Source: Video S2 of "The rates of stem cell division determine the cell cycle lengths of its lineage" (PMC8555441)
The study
The authors estimate cell-cycle lengths of germline stem cells (GSCs) and their transit-amplifying progeny (gonialblast, then 2-, 4- and 8-cell cysts) from cell counts in fixed testes, combined with M-phase durations measured live. They also alter cell-cycle regulators genetically.

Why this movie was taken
It belongs to the control set used to time M-phase. A testis from a 4-day-old adult was dissected and imaged ex vivo by confocal microscopy. Red: histone-RFP driven by nosGal4vp16, labelling nuclei of GSCs and their progeny. Green: Jupiter-GFP protein trap, labelling microtubules. No cell-cycle perturbation. The followed cell is probably a gonialblast, the immediate GSC daughter; the file could be another stage of the series. Single panel. Asterisk: hub (stem cell niche). Arrowheads: centrosomes. Yellow circle: nucleus marked by the authors. The clock runs 00:00 to 01:28, read as h:min; 14 frames, about 7 min apart on average. Scale bar 10 µm.

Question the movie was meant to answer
How do the microtubules and nucleus of the marked cell change over time, and how long does its M-phase last?

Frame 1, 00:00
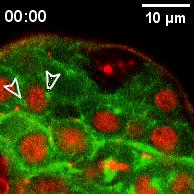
At the tip of the testis, germline stem cells (GSCs) surround the somatic hub, whose signals keep them in the stem state. A GSC division normally leaves one daughter at the hub and displaces the other, the gonialblast. Two somatic cyst cells enclose the gonialblast, which divides with incomplete cytokinesis into 2-, 4- and 8-cell cysts, and finally 16 spermatocytes. Histone-RFP reports germline chromatin. Jupiter-GFP reports microtubules in germline and soma alike, so the bright bands between germ cells are probably cyst-cell extensions. The experiment times M-phase in an unperturbed cell; combined with counts from fixed testes, that duration helps scale cell-cycle length.

The followed cell, probably a gonialblast, appears to be in late G2 or early prophase. Its two marked centrosomes already lie about 5.5 µm apart on roughly opposite sides of the nucleus, yet the histone signal still fills a rounded nucleus without distinct chromosomes, and no spindle crosses it. Separated centrosomes alone do not prove M-phase entry, because Drosophila male GSCs, for example, separate theirs long before mitosis. Deeper in the tissue, another germ cell offers a comparison: its chromatin forms a compact bar crossed by dense microtubules, consistent with metaphase. Two germ cells near it are at a different stage, with broad, rounded nuclei flanked by microtubule foci that resemble prophase asters, so they probably belong to another cyst.

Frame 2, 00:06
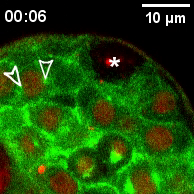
The followed cell has not visibly entered mitosis. Its centrosomes still sit against opposite sides of the nucleus, and histone-RFP still fills a round nucleus with no resolved chromosomes or microtubules crossing it. It therefore remains in late G2 or very early prophase, with its nuclear envelope probably intact. The general fall in histone signal also affects non-dividing nuclei and accompanies a change of plane, so it is not chromatin loss.

The marked hub, which lacks the germline histone signal of the surrounding nuclei, lies roughly a cell's width or more from this cell. That fits a displaced gonialblast better than a GSC, though a second nucleus only about 6 µm away, cut by the edge of the view, leaves a 2-cell cyst possible.

Deeper in, where the metaphase bar lay, two rounded germ cells with cytoplasm poor in Jupiter-GFP each hold a small, compact nucleus about 4 µm across against a microtubule bundle. They have probably just separated their chromosomes and are in telophase, although the plane has shifted. A third germ cell, still with a broad 5 µm nucleus, carries a microtubule mass on each side of it, as in prophase. The two states fit separate cysts dividing on their own schedules.

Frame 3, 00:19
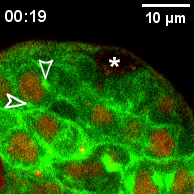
The followed cell is probably preparing for mitosis but has not visibly entered M-phase. One marked centrosome now lies around the side of the nucleus from where it was, while its partner stays on the hub-facing side, so the two are no longer directly opposite. The line between them has turned about 30° while the neighbouring nuclei as a group turned hardly at all. The cell may be moving centrosomes along the nuclear envelope, typically the work of dynein and cortical pulling, or its nucleus may have turned; local tilt through the optical section could mimic either. Jupiter-GFP looks stronger at the hub-facing centrosome, which hints at more microtubule nucleation as centrosomes mature, though neighbouring microtubules may contribute. Histone-RFP still fills a rounded nucleus and no spindle crosses it, so late G2 or early prophase still fits.

Deeper in, two adjacent germ cells now have bright microtubule masses flanking broad chromatin, one probably the cell seen this way at 00:06. Their matching state supports synchronous prophase within that cyst. Beside them, the cells that looked telophase-like keep a dense microtubule mass between small nuclei, as expected of a central spindle outlasting chromosome separation.

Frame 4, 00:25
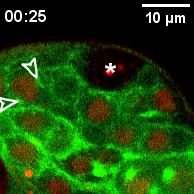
The followed cell is still poised before M-phase: over these 6 minutes its centrosomes stay about 6 µm apart on the same two sides of the nucleus, and histone-RFP still fills a smooth, rounded nucleus. The pair moved with the nucleus as the tissue shifted, so the centrosomes are probably held at the nuclear envelope rather than still separating. The stronger Jupiter-GFP at the hub-facing centrosome at 00:19 has not persisted, which weakens my suggestion of centrosome maturation; neighbouring microtubules or the focal plane probably explain it. Late G2 remains the better reading, so M-phase timing should not start yet.

Deeper in, two neighbouring germ cells still pair compact, intense microtubule masses with broad chromatin. If they are the same cells as before, they have carried such masses since 00:00 without visibly reaching metaphase alignment or anaphase, a prophase-like stage of at least 25 minutes. In the adjacent cyst, nuclei about 3–4 µm across flank a persisting microtubule mass, consistent with daughters re-forming after division. On another side of the hub, a short, dense microtubule bundle lies between germ cells, possibly a spindle remnant between daughters or a cyst-cell process.

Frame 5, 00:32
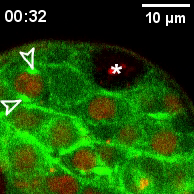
The followed cell now appears to be entering M-phase. Both marked centrosomes, barely distinct from their surroundings at 00:25, carry dense caps of Jupiter-GFP pressed against opposite sides of the nucleus. Unlike the one-sided signal at 00:19, the pair strengthened together, and the nearby interphase-like germ cells gained no such caps. The cell is probably maturing its centrosomes: in other fly cells, mitotic kinases such as Polo and Aurora A drive scaffold assembly, recruitment of γ-tubulin and more microtubule nucleation (PMC11804907).

Histone-RFP has become somewhat patchier, which may be early chromosome condensation, while the nucleus stays rounded and no microtubules visibly cross it. Prophase fits best, with the envelope probably still largely intact. The centrosomes remain about 6 µm apart, so this is a change in activity more than separation. M-phase onset can be bracketed between 00:25 and 00:32.

Deeper in, one of the germ cells that carried paired microtubule masses has probably reached metaphase: in a rounded cell of the same cyst region, a small, very bright chromatin mass replaces the broad nucleus, though the plane shows only part of it. In the adjacent cyst, a regrown nucleus nearly 5 µm across sits beside the shrinking microtubule mass.

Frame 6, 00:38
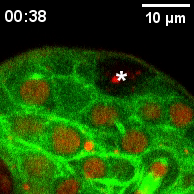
The followed cell is probably still in prophase, with its nuclear envelope apparently intact. Jupiter-GFP still forms a dense cap over one centrosome, but the opposite cap no longer stands out from neighbouring microtubules. Because many nearby nuclei have changed size or brightness, that centrosome has probably left the focal plane rather than lost its nucleating activity. Histone-RFP remains mottled within a rounded nucleus, no clearer than at 00:32, and no spindle crosses it. The 00:25–00:32 bracket for M-phase onset is therefore still provisional.

Deeper in, a rounded germ cell now has a massive microtubule array with compact chromatin at one end and a second histone signal at the other, cut off by the frame edge. This fits late anaphase or telophase, when a central spindle lies between separating chromosome sets.

Near the hub, a short microtubule bundle joins the region between two interphase-like germ cells, possibly a spindle remnant linking a GSC to its daughter, newly in focus.

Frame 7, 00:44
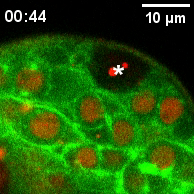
The followed cell is still in prophase, its two centrosomes active at opposite sides of an apparently intact nucleus. Jupiter-GFP again marks both, about 6 µm apart. The far centrosome's return supports focal drift, rather than lost nucleating activity, as the reason its cap faded at 00:38. Histone-RFP is patchy, but no more so than in some non-dividing germ nuclei, so condensation is not yet demonstrated. No microtubules visibly cross the nucleus, so envelope breakdown and spindle assembly probably lie ahead. The paired caps strengthen the provisional 00:25–00:32 onset bracket. At the edge of the view, where the neighbouring nucleus seen at 00:06 lay, a similarly bright microtubule focus appears beside a faint histone signal; a second, synchronous cell of a 2-cell cyst therefore cannot be excluded.

Deeper in, dense microtubules now lie against a rounded, about 5 µm nucleus with diffuse histone signal, where compact chromatin sat before, and a second nucleus lies on their other side. These are probably daughter nuclei re-forming at the ends of a central spindle, although the plane shifted.

The bundle between two interphase-like germ cells near the hub persists, thinner, which favours a lingering spindle remnant, though a cyst-cell process remains possible.

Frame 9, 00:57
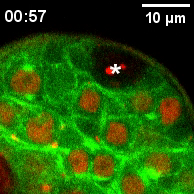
The followed cell is still in prophase, and its two centrosomes again press dense microtubule caps against opposite sides of an unbroken nucleus. The caps faded at 00:50 and returned by 00:57, still about 6 µm apart, so focal drift probably explains the dip. The nucleus is slightly wider across the axis between the caps, as if the growing asters were flattening it, though a different section could do the same. Histone-RFP still fills the nucleus, with a dimmer centre. That could be a nucleolus, which other germ nuclei also seem to show, so it does not prove further condensation. No spindle crosses it, so envelope breakdown has not visibly occurred. If onset was at 00:25–00:32, prophase has lasted at least 25 minutes; otherwise those first caps marked late G2 maturation.

Deeper in, the dense microtubule mass persists beside a rounded, diffuse nucleus but looks weaker, consistent with a central spindle being dismantled after division. The bundle near the hub extended into a band along the cell border at 00:50, then faded, so a cyst-cell process now seems likelier than the spindle remnant I favoured.

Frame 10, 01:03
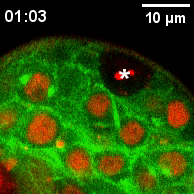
The followed cell is probably swinging its future spindle axis while still in prophase. Its two Jupiter-GFP caps have turned by about 60° in 6 minutes but remain about 6 µm apart on opposite sides of the nucleus. The hub and neighbouring germ nuclei shifted without a matching turn, so tissue rotation cannot account for this, though some tilt could contribute. One centrosome now lies nearer the hub-facing side, and the axis points within about 35° of the hub direction. Dynein and cortical forces on astral microtubules probably drive such a turn, but a settled orientation is not yet shown.

The caps are now compact and intense, consistent with further centrosome maturation. Histone-RFP is for the first time clearly clumpier than in any neighbouring germ nucleus, brightest toward one edge with an off-centre dim patch, so chromosome condensation is now convincing; the dim patch may be the nucleolus. No microtubules cross the nucleus, so envelope breakdown still appears to lie ahead.

Near the hub, a straight microtubule bundle about 7 µm long now runs from the hub margin between two germ cells, further favouring a somatic cyst-cell process. Deeper in, the dense microtubule mass is smaller, through disassembly or a shifted plane.

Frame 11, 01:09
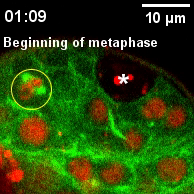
The followed cell has left prophase and is organising its chromosomes between two spindle poles. The rounded nuclear outline of 01:03 is gone. Histone-RFP now forms an irregular, clumped band lying roughly across the axis between the Jupiter-GFP masses, so the nuclear envelope probably became permeable to microtubules or broke down within these 6 minutes. The poles have closed from about 6 to 4 µm, as expected if microtubules now link them through the chromatin instead of bracing against a nucleus, though tilt could shorten the distance. The axis has begun to swing back, by about 15°, reversing part of the turn seen at 01:03. The authors mark the beginning of metaphase; the loose chromatin suggests that alignment is still being completed.

If M-phase began with the caps at 00:25–00:32, the cell took 31–44 minutes to lose its nuclear outline, so some of that time may belong to late G2.

The nearest germ nucleus in view stays round and diffuse, without caps. Because cyst-mates normally divide in synchrony, this favours a gonialblast over a 2-cell cyst, but the closer neighbour seen at the edge of the view until 00:25 can no longer be followed.

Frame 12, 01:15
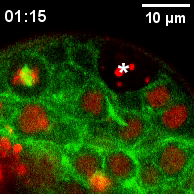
The followed cell has built a compact bipolar spindle and is now in metaphase. The two Jupiter-GFP masses that flanked loose chromatin at 01:09 have joined into one dense array about 4 µm long, and histone-RFP extends to both sides of it as a band about 5 µm wide. Kinetochore microtubules have probably drawn the chromosomes toward the equator, although the ragged plate suggests that alignment is incomplete. The surrounding cytoplasm is now a rounded zone poor in Jupiter-GFP, as expected when the cell rounds up and microtubules concentrate in the spindle.

The spindle axis has swung a further 35° or so in the direction it began to return at 01:09, while the hub and neighbouring nuclei hardly turned. It now lies within about 15° of the cap axis at 00:57 and nearly across the direction to the hub, so the excursion at 01:03 was transient. Unlike a GSC, which typically points its spindle at the hub, this cell shows no such alignment, in keeping with a gonialblast.

The chromatin has not separated, so metaphase has lasted about 6 minutes so far. The nearest germ nucleus in view remains interphase-like.

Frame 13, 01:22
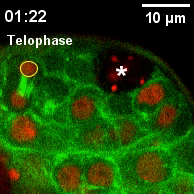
The followed cell has completed anaphase and entered telophase, as the authors mark. Two rounded, fairly diffuse histone-RFP nuclei, each about 3–4 µm across, now lie about 7 µm apart where one ragged plate stood. Their chromosomes are probably decondensing as envelopes re-form. Between them, Jupiter-GFP marks a central spindle of at least two parallel bundles, about 4 µm long. In other cells, its antiparallel microtubules are crosslinked and slid apart while they guide the cleavage furrow. No furrow is resolved here.

Segregation fell wholly within these 7 minutes, so anaphase was fast compared with the long prophase-like stage. Metaphase lasted at most about 13 minutes from the marked start. The 6–19 minutes between loss of the nuclear outline and separation fits male GSCs, which take 10.0 ± 2.1 minutes from envelope breakdown to anaphase (PMC4388834). M-phase up to this point spans 50–57 minutes from the first caps, or 13–19 minutes from the loss of the nuclear outline.

The division axis turned on by about another 35° and matches the cap axis of 00:32–00:44, largely across the hub direction, leaving both daughters well away from the niche. The nearest germ nucleus in view remains undivided, in keeping with a gonialblast.

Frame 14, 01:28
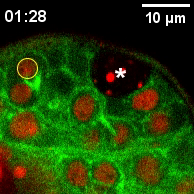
The followed cell is finishing telophase: its two daughter nuclei are rebuilding while the central spindle is remodelled. Each nucleus has grown from about 3.5 to over 4 µm across, nearly doubling in volume if spherical, with smooth, diffuse histone-RFP. Chromatin is probably decondensing as re-formed envelopes import protein, although a shifted section could exaggerate the growth.

The nuclei have moved from about 7 to 5.5 µm apart, so anaphase elongation has ended and they are probably relaxing back. The parallel Jupiter-GFP bundles have become a shorter, converging wedge on the hub-facing side of the internuclear axis, consistent with a furrow gathering them toward a midbody. No furrow or ring canal is resolved, so the incomplete cytokinesis expected of a gonialblast remains unconfirmed.

Counting to this last frame, M-phase lasted 56–63 minutes from the first caps, or 19–25 minutes from loss of the nuclear outline; the prophase-like stage therefore dominates, and its uncertain onset limits the estimate. The nearest germ nucleus that stayed in view never divided, though the closer neighbour at the edge was lost from view early.

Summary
Signals from the somatic hub maintain the GSCs, while displaced daughters become gonialblasts that amplify inside somatic cyst-cell envelopes. The followed cell sits away from the hub and divides without a visible synchronous partner, which fits a gonialblast; a close neighbour lost at the edge of the view after 00:25 keeps a 2-cell cyst possible. From 00:00 to 00:25 its centrosomes already lay apart around a round nucleus with diffuse histone-RFP, probably late G2. By 00:32 both carried dense Jupiter-GFP caps, consistent with centrosome maturation, but chromatin became clearly clumpier than in neighbouring nuclei only at 01:03. The caps faded and returned, probably through focal drift. Their axis swung sharply by 01:03, then swung back as the spindle formed. By 01:09 the nuclear outline was gone and clumped chromosomes lay between the poles. A compact spindle formed by 01:15. By 01:22 the chromosomes had separated into two nuclei joined by central-spindle bundles. At 01:28 those nuclei were larger and the bundles had narrowed to a wedge. Deeper in, two other germline groups divided at different times: one was in metaphase at 00:00 and probably in telophase by 00:06; the other carried paired caps from 00:00 to 00:25 and was in late anaphase or telophase by 00:38. Germline units therefore divide independently.

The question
The movie answers this partly. The order of events is clear: paired microtubule caps (00:32, 00:44), chromosomes between poles (01:09), compact spindle (01:15), separated nuclei with a central spindle (01:22) and rebuilding nuclei (01:28). From first caps (between 00:25 and 00:32) to telophase at 01:22, M-phase lasted about 50–57 minutes, of which roughly 13–19 followed loss of the nuclear outline. Counting to 01:28, the stage that the GSC movie of this control set labels end of telophase, gives 56–63 minutes. The author-marked metaphase start to telophase took about 13 minutes; the same labels are 6–13 minutes apart in the GSC and cyst movies of the set. Onset is the weak point: caps may begin in late G2, and neither envelope nor furrow is labelled. The authors mark separated centrosomes from 00:00; a clock started there would give at least 82–88 minutes. Sampling, focal drift and a single cell limit precision.

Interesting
1. The capped, prophase-like stage lasted 31–44 minutes, far longer than spindle assembly and segregation. A deeper germ group also held caps for at least 25 minutes, then separated its chromosomes within 13, so this seems to be a general germline pattern. The cells may activate Cdk1 slowly, or their centrosomes may mature before M-phase commitment. Confidence in the pattern is fair, in the cause low. Imaging a Cyclin B reporter, γ-tubulin and a nuclear-envelope marker together would separate these.

2. The cap axis turned about 60° toward the hub direction by 01:03, then the forming spindle turned back by roughly 50° by 01:15, and the daughters separated along nearly the same axis as the caps at 00:32–00:44, largely across the hub direction. The axis may rock and then be restored by a cue such as cyst-cell contacts, or gonialblasts may lack a fixed cue and the match be chance. Neighbouring nuclei did not turn, so whole-tissue rotation is excluded, but tilt may contribute. Three-dimensional tracking of many cells, with dynein or Mud depletion, would test this.

3. A microtubule bundle about 7 µm long ran from the hub margin between two interphase-like germ cells from 01:03 to 01:28, weaker at 01:22. It could be a cyst-cell process or a spindle remnant linking a GSC to its daughter. In the 2-cell-cyst movie of the set, the remnant of a division beside the hub had shrunk to about 2 µm within 10 minutes, which favours a cyst-cell process. A cyst-cell membrane marker and the midbody protein Pavarotti would distinguish them.

